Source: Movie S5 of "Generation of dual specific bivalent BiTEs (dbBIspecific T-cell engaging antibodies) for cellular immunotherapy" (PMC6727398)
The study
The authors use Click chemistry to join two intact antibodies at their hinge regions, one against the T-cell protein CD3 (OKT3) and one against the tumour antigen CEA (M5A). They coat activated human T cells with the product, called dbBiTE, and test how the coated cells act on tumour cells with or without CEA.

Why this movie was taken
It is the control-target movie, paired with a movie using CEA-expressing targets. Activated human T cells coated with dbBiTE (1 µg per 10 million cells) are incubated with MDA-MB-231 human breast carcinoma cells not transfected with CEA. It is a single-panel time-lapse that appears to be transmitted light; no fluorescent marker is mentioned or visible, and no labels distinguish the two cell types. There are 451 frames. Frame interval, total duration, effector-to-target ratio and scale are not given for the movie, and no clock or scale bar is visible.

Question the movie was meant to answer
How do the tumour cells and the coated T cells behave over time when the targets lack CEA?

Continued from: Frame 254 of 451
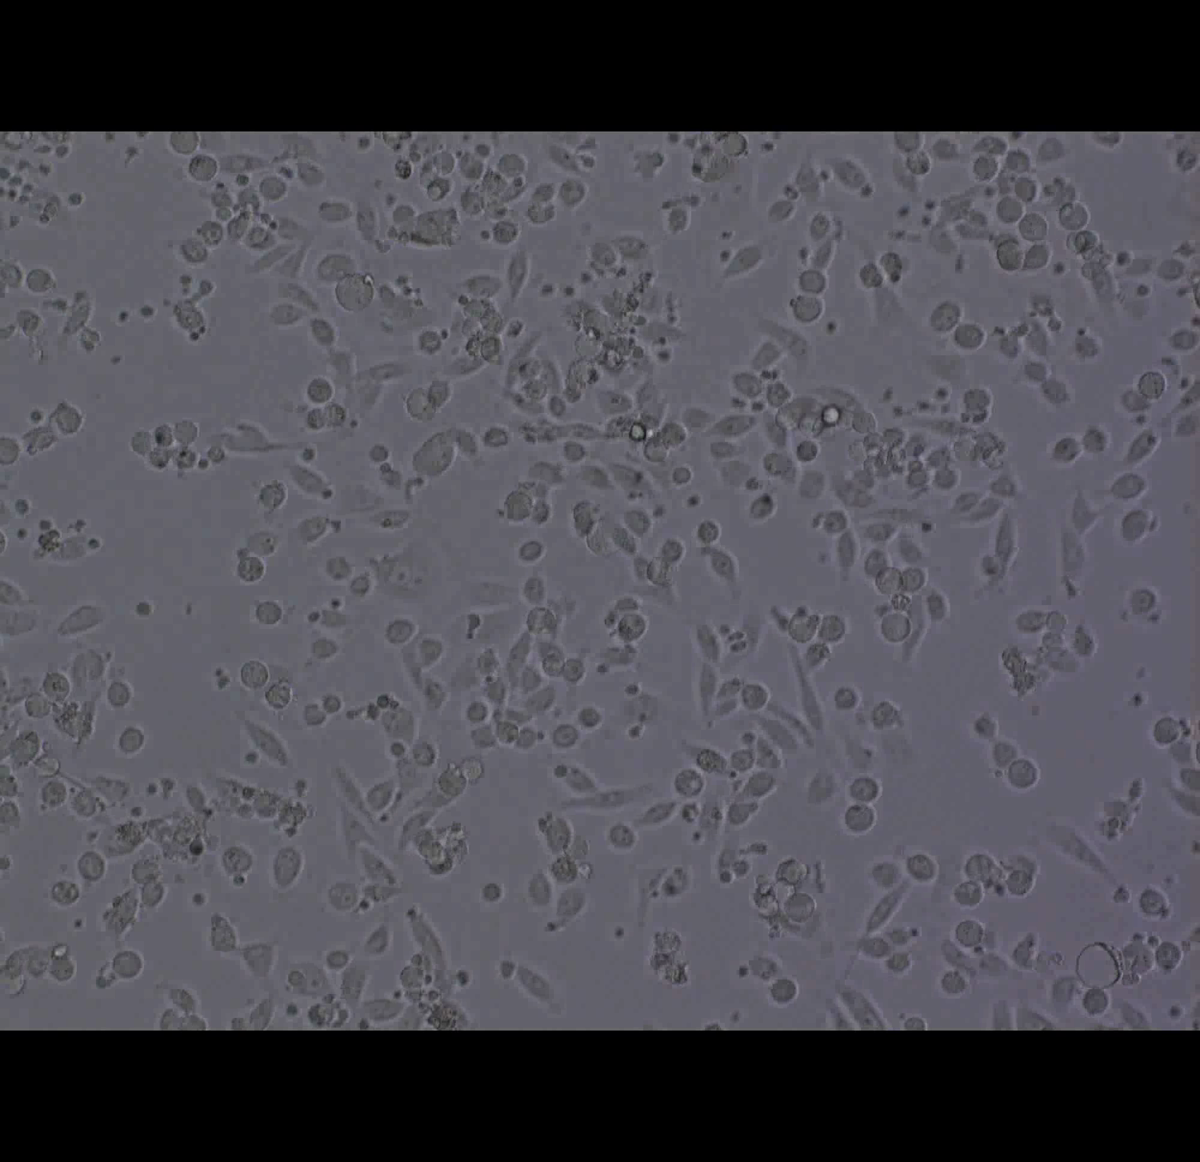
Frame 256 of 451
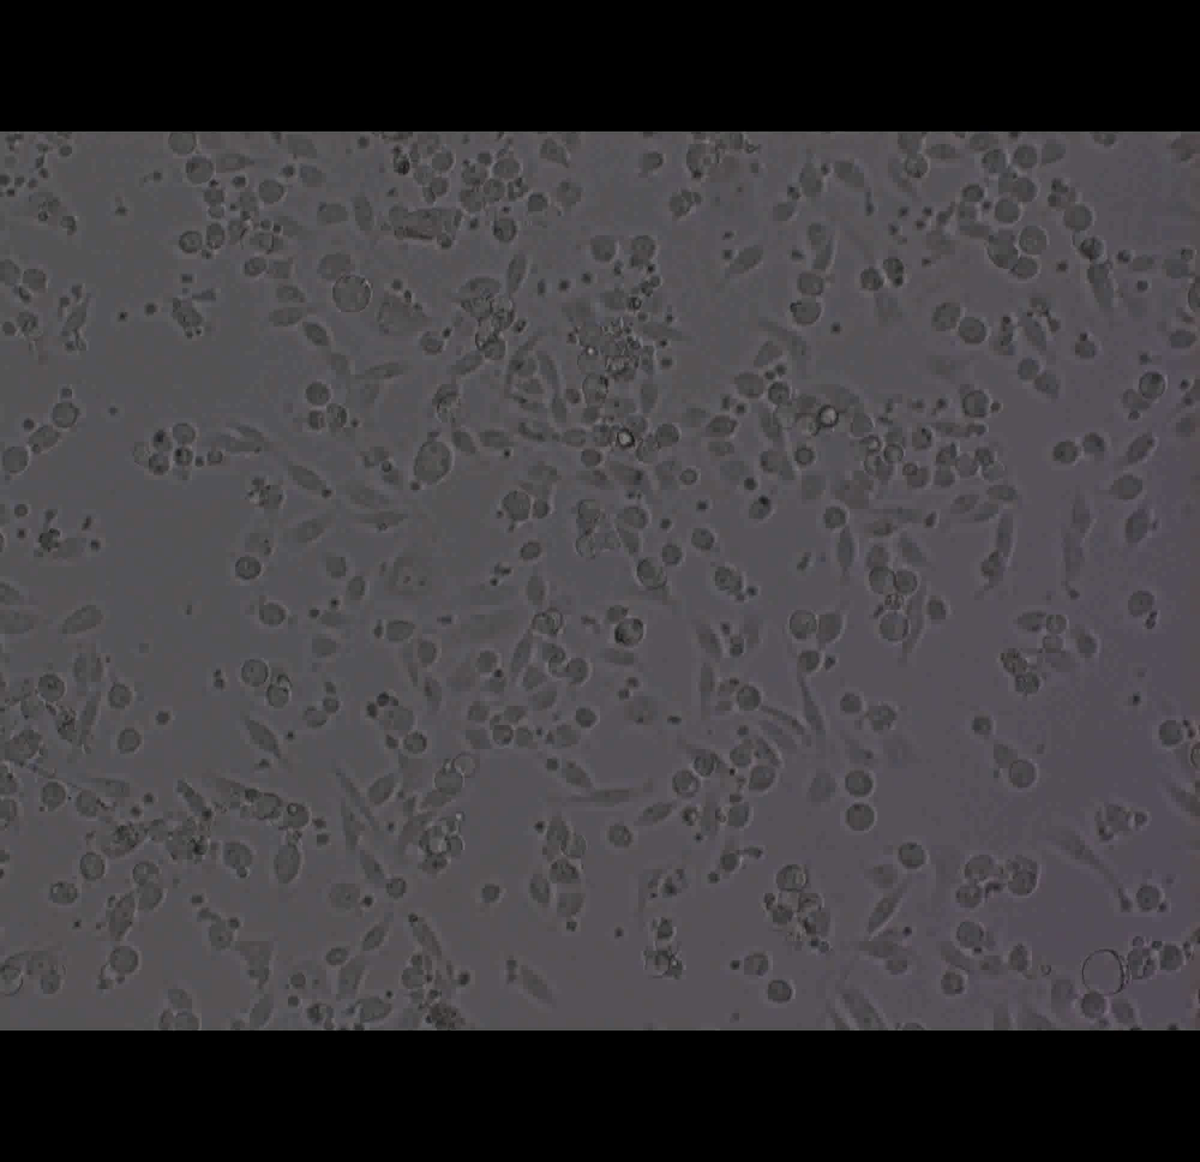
The small, motile cells, probably armed T cells, keep changing contacts quickly while most tumour cells hold their ground, as expected if the M5A half finds no CEA to anchor a synapse. Left of centre, one small dark body leaves its open spot and advances in the same direction through both steps, so it is probably a crawling T cell rather than debris.

Right of centre, a teardrop-shaped cell with a visible nucleus withdraws its tapered end and rounds up. Two small bodies are still a gap away when it has already rounded, and touch it only at the next step. The rounding therefore came before this contact, which favours released adhesions and cortical contraction, or mitotic entry, over injury by those cells.

The long-lived granular clump toward the right edge stays coarse, so dying cells there remain plausible. The large clear vesicle at lower right persists, while nearby spindles stay spread, so injury remains local.

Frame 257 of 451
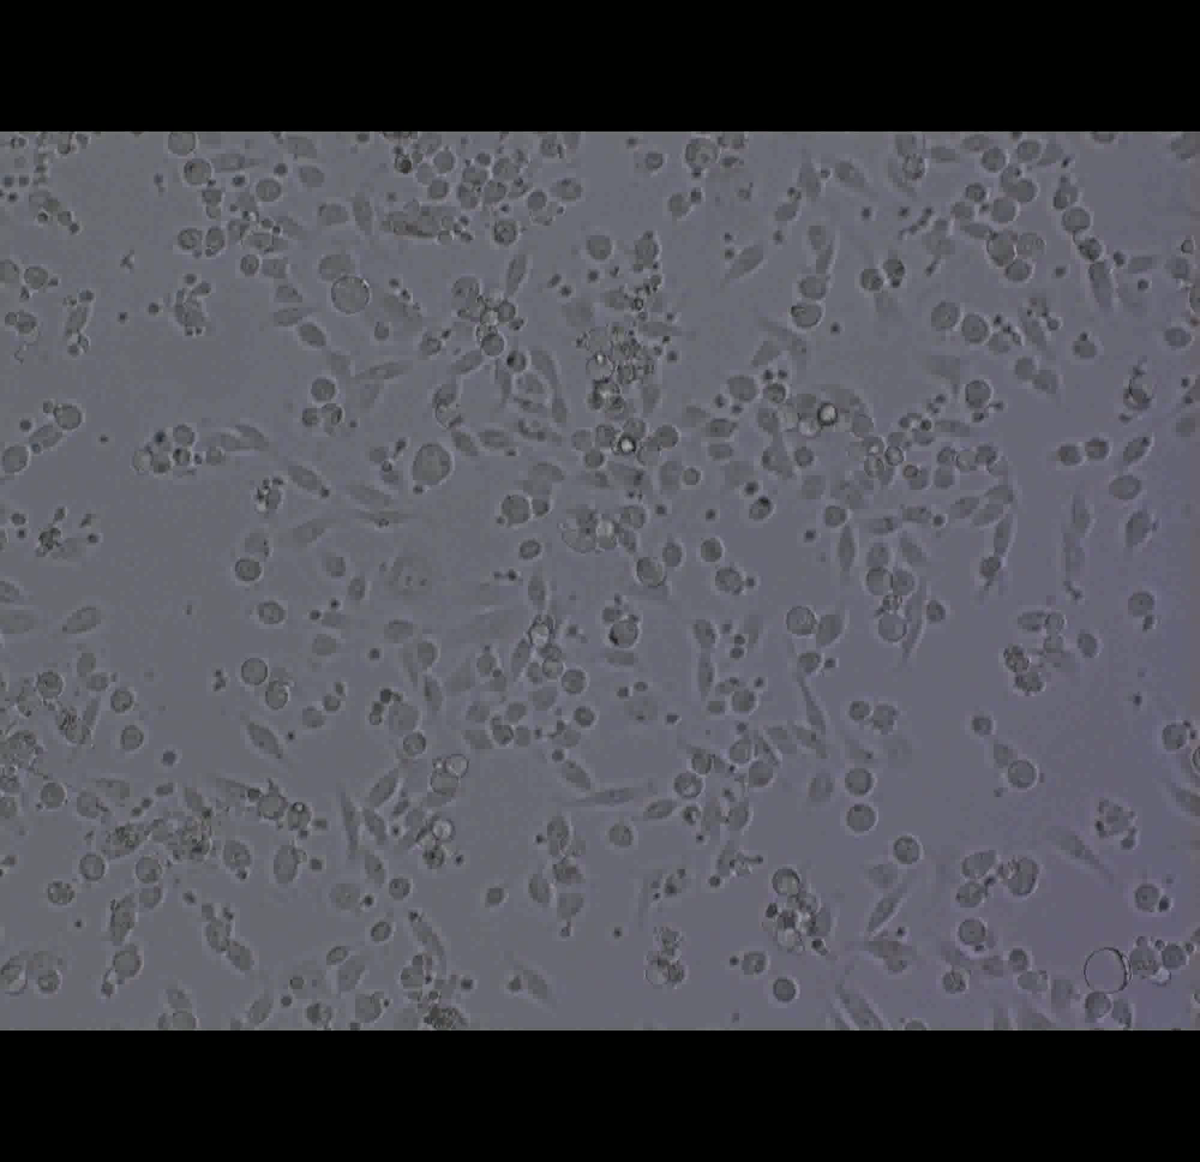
The tumour cells stay spread and lose some contacts, while a few others show fresh signs of injury. At lower right, the small body at the tip of the spindle cell leaves, and the cell keeps its tapered tail, which now simply ends where the body had been. The tumour cell neither rounds nor blebs after losing this long-held contact, as expected if it never became a CEA-anchored synapse.

Near the right edge, a smooth, round cell becomes a lumpy mass with a dark core. Blebbing or early death would explain this, but so would small cells climbing over it. Just above centre, and in the cluster at lower right, clear, swollen bodies appear, suggesting ballooning membranes, though sharper imaging may exaggerate them. The large clear vesicle is unchanged.

The granular clump toward the right edge remains knobbly, so injury there is still plausible.

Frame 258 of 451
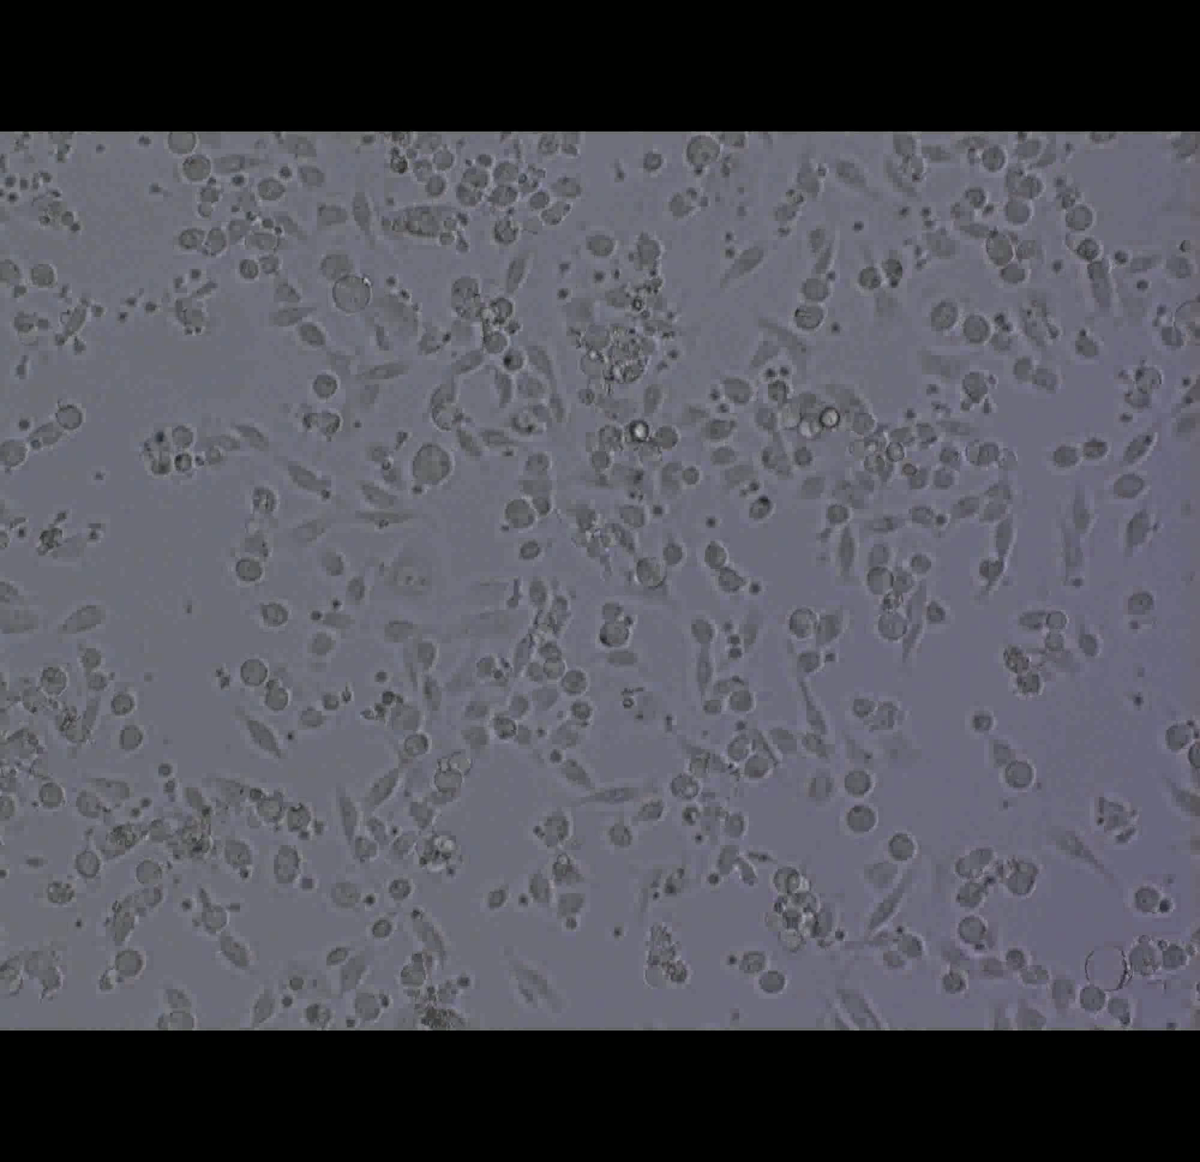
The small, motile cells, probably armed T cells, keep rearranging on tumour-cell surfaces without triggering general loss. On the knobbly cell toward the right edge, the small attached bodies shift and some elongate while the outline turns angular. This fits crawling T cells whose contacts are not fixed by CEA, though blebbing remains possible.

At lower right, the tapered spindle keeps its long, thin tail with nothing at its tip, so losing the small cell left its adhesion intact. To its left, a broad, flattened cell no longer holds that shape, and two compact cells occupy the site; contraction uncovering a neighbour is more likely than such an abrupt division.

The lumpy mass near the right edge now looks like rounded bodies without the dark core. That favours overlapping cells over early death, although one is pale with a sharp rim, so membrane ballooning is still possible. Below centre, coarse fragments appear where a flat cell lay, possibly new injury or arriving small cells. The clear vesicle persists.

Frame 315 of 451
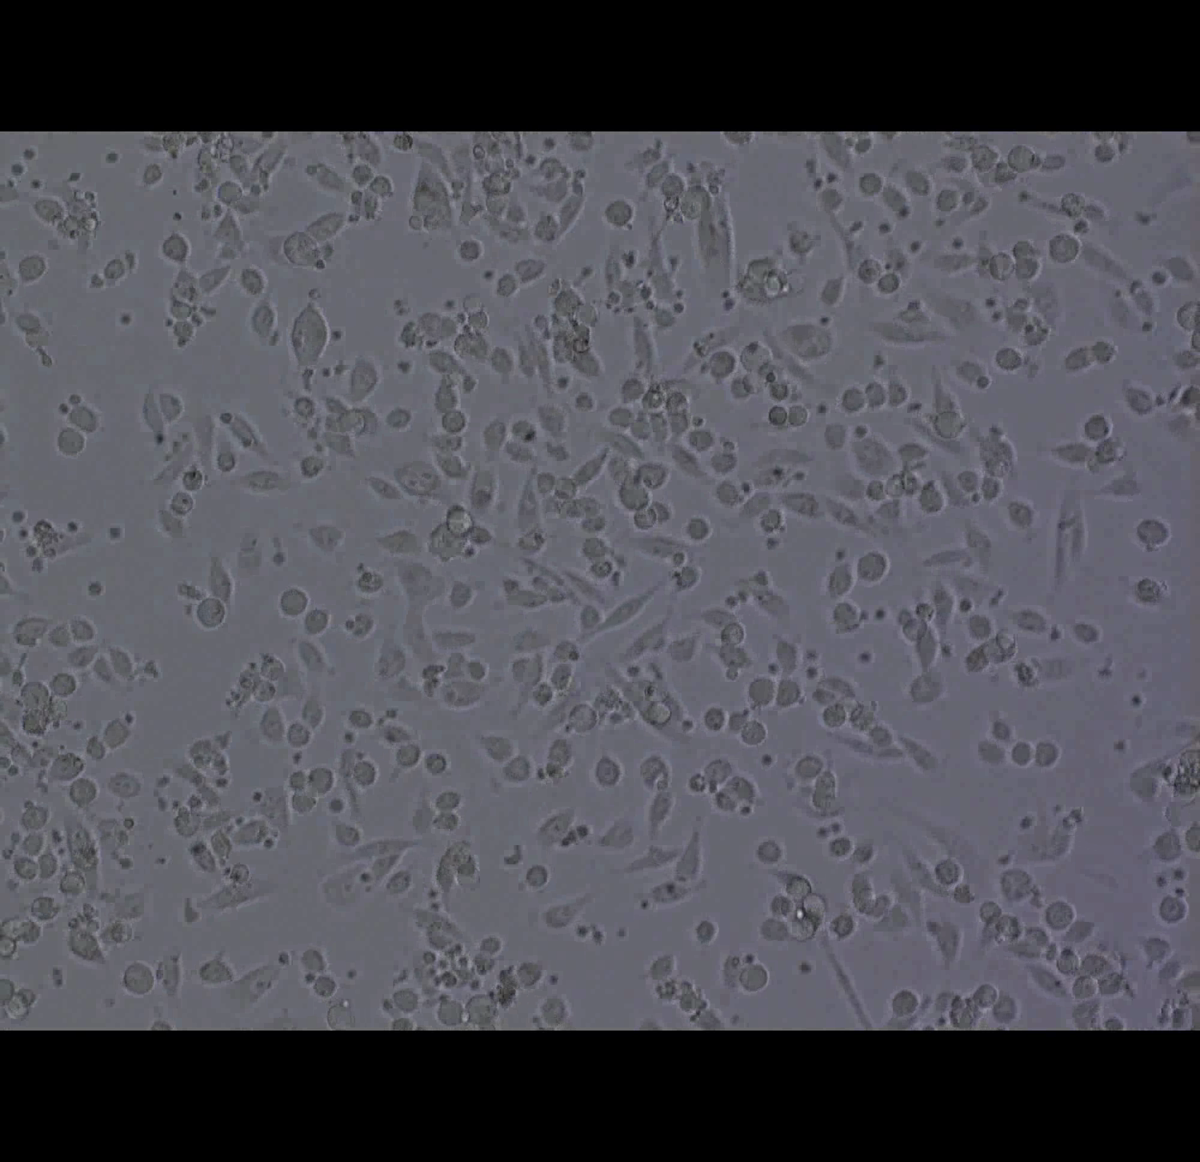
The CEA-negative tumour cells are spreading and migrating into open substrate, so sustained exposure to the armed T cells has not cleared them. Spindle cells gradually extend through the gap below centre and several lie roughly parallel there, while long cells also appear at upper left and near the lower edge. Actin-driven protrusion and renewed adhesion would explain this; division may add cells, but I cannot trace enough pairs to show it. Right of centre, paired spindles stay near the same site, indicating durable attachment.

The upper-central aggregate repeatedly opens and compacts and ends smaller, favouring cell exchange over fixed, CEA-anchored contacts, although some dying cells may have detached.

Injury remains local. The refractile bodies right of centre persist at first, then disappear, and the large clear vesicle at lower right is finally lost, consistent with rupture or detachment. A coarse mass gathers at the right edge, and a refractile body appears in the lower-right cluster. Both could mean fresh death or crowding; neither identifies T-cell killing.

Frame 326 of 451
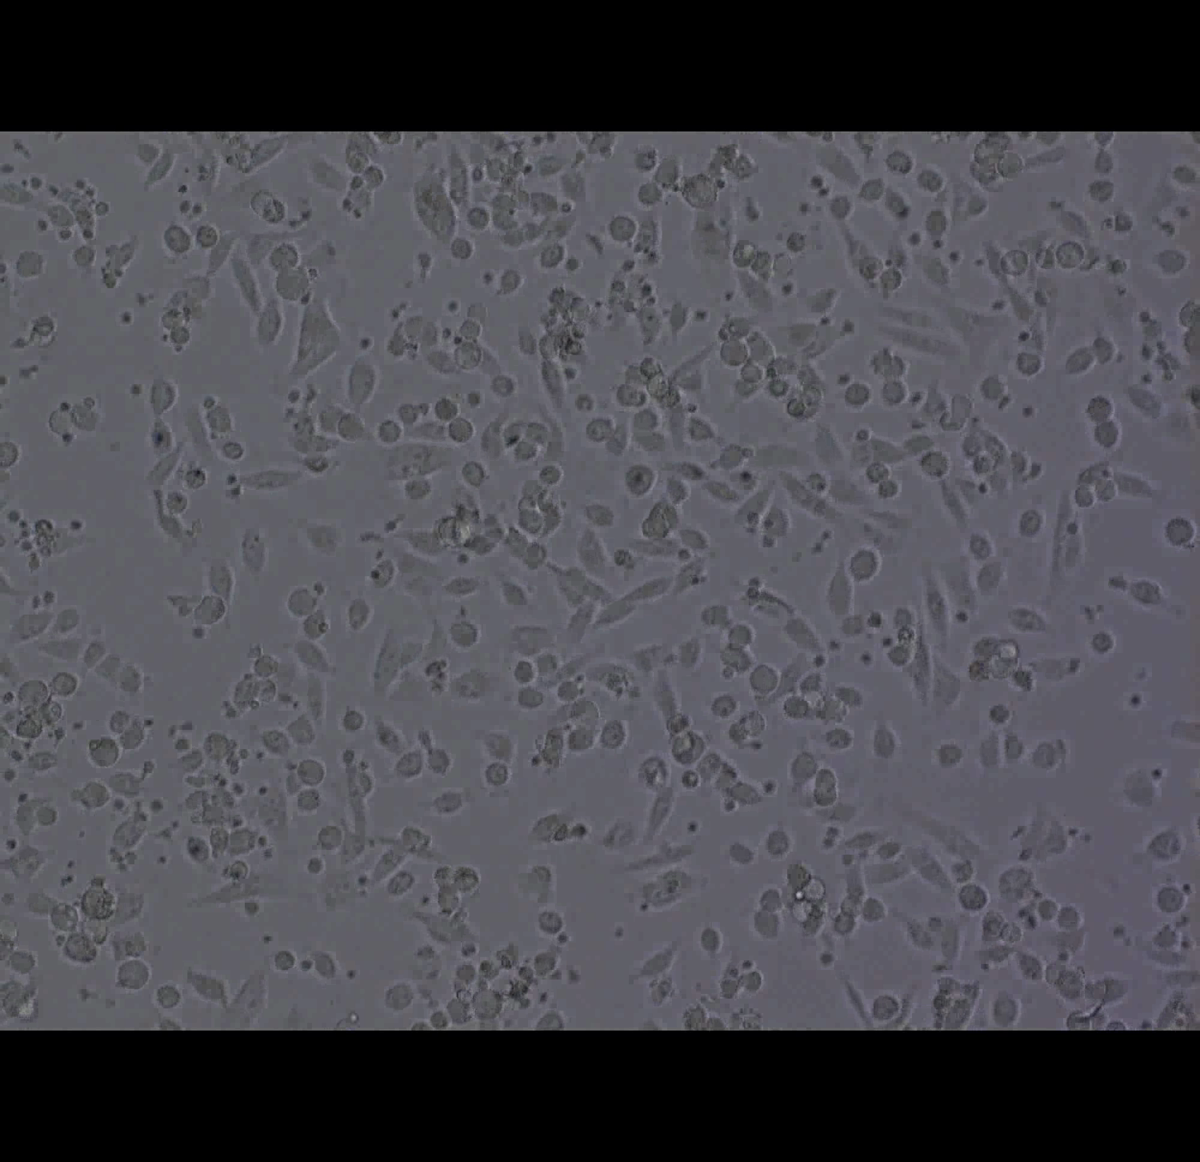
The CEA-negative tumour cells keep polarising and spreading beside the armed T cells, and injury stays confined to single cells. At upper left, a spindle cell gradually broadens at one end into a triangle, as expected when Rac- and Arp2/3-driven actin widens a leading lamella. Right of centre, cells partly hidden under rounded bodies lengthen into parallel vertical spindles, so those contacts do not stop adhesion or protrusion.

Below centre, a flattened cell that already contains a large, clear, round body draws in to a sphere at the base of a long process, with the body still inside its outline. A persistent vacuole or an engulfed cell fits better than a membrane balloon about to burst, though a pale cell lying over it could look similar.

Fresh swollen bodies appear late in a cluster toward the right, and a knobbly, probably blebbing cell emerges at lower left. The coarse mass at the right edge is lost by the end, through detachment, dispersal or movement out of view. Neighbours remain spread, which still argues against CEA-directed clearance, although occasional T-cell killing by other routes remains possible.

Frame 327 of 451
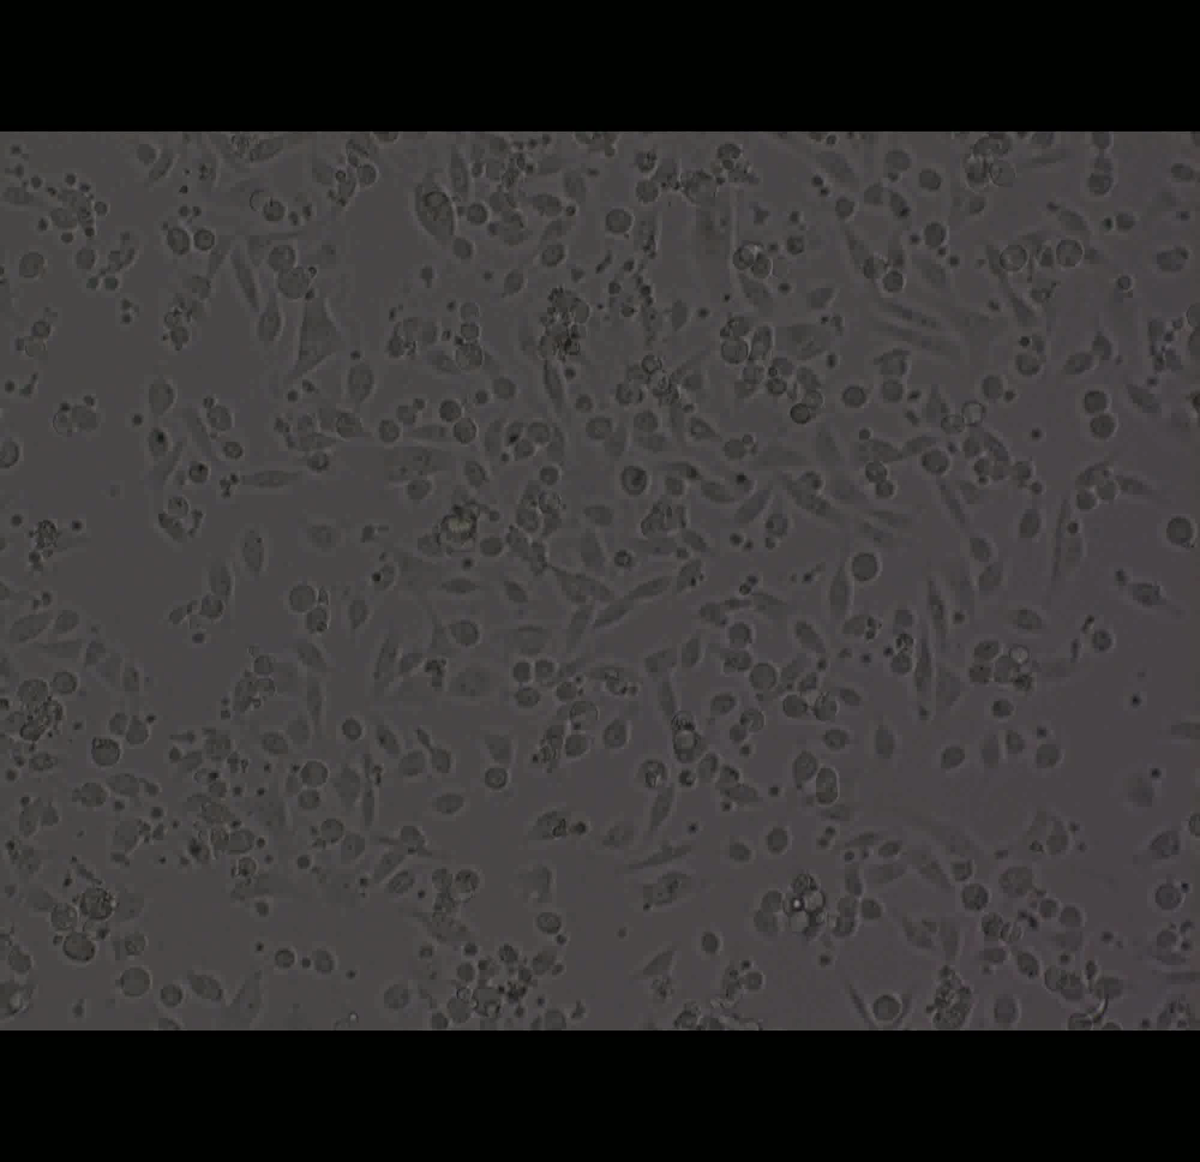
The tumour cells stay anchored while small cells beside them move, as expected if armed T cells are probing without a CEA bridge to hold them. The parallel vertical spindles toward the right keep their shape and place, although a small dark body now sits at the lower tip of one. Nearby, two small elongated bodies appear beside a round cell, probably crawling T cells, while another round cell becomes slightly teardrop-shaped, perhaps starting to polarise.

The cluster with swollen bodies toward the right changes most. Its coarse, bubbly mass now looks like several smooth, separate cells with one small clear vesicle. Crowded cells sliding apart therefore explain much of that texture better than collective death, though the vesicle may still be a membrane bleb.

In contrast, the lower-right cluster keeps its clear, ballooned bodies and the refractile body left of centre persists, so local injury continues. The cells move about as far as in other single steps, so the abrupt dimming is only a change of lighting.

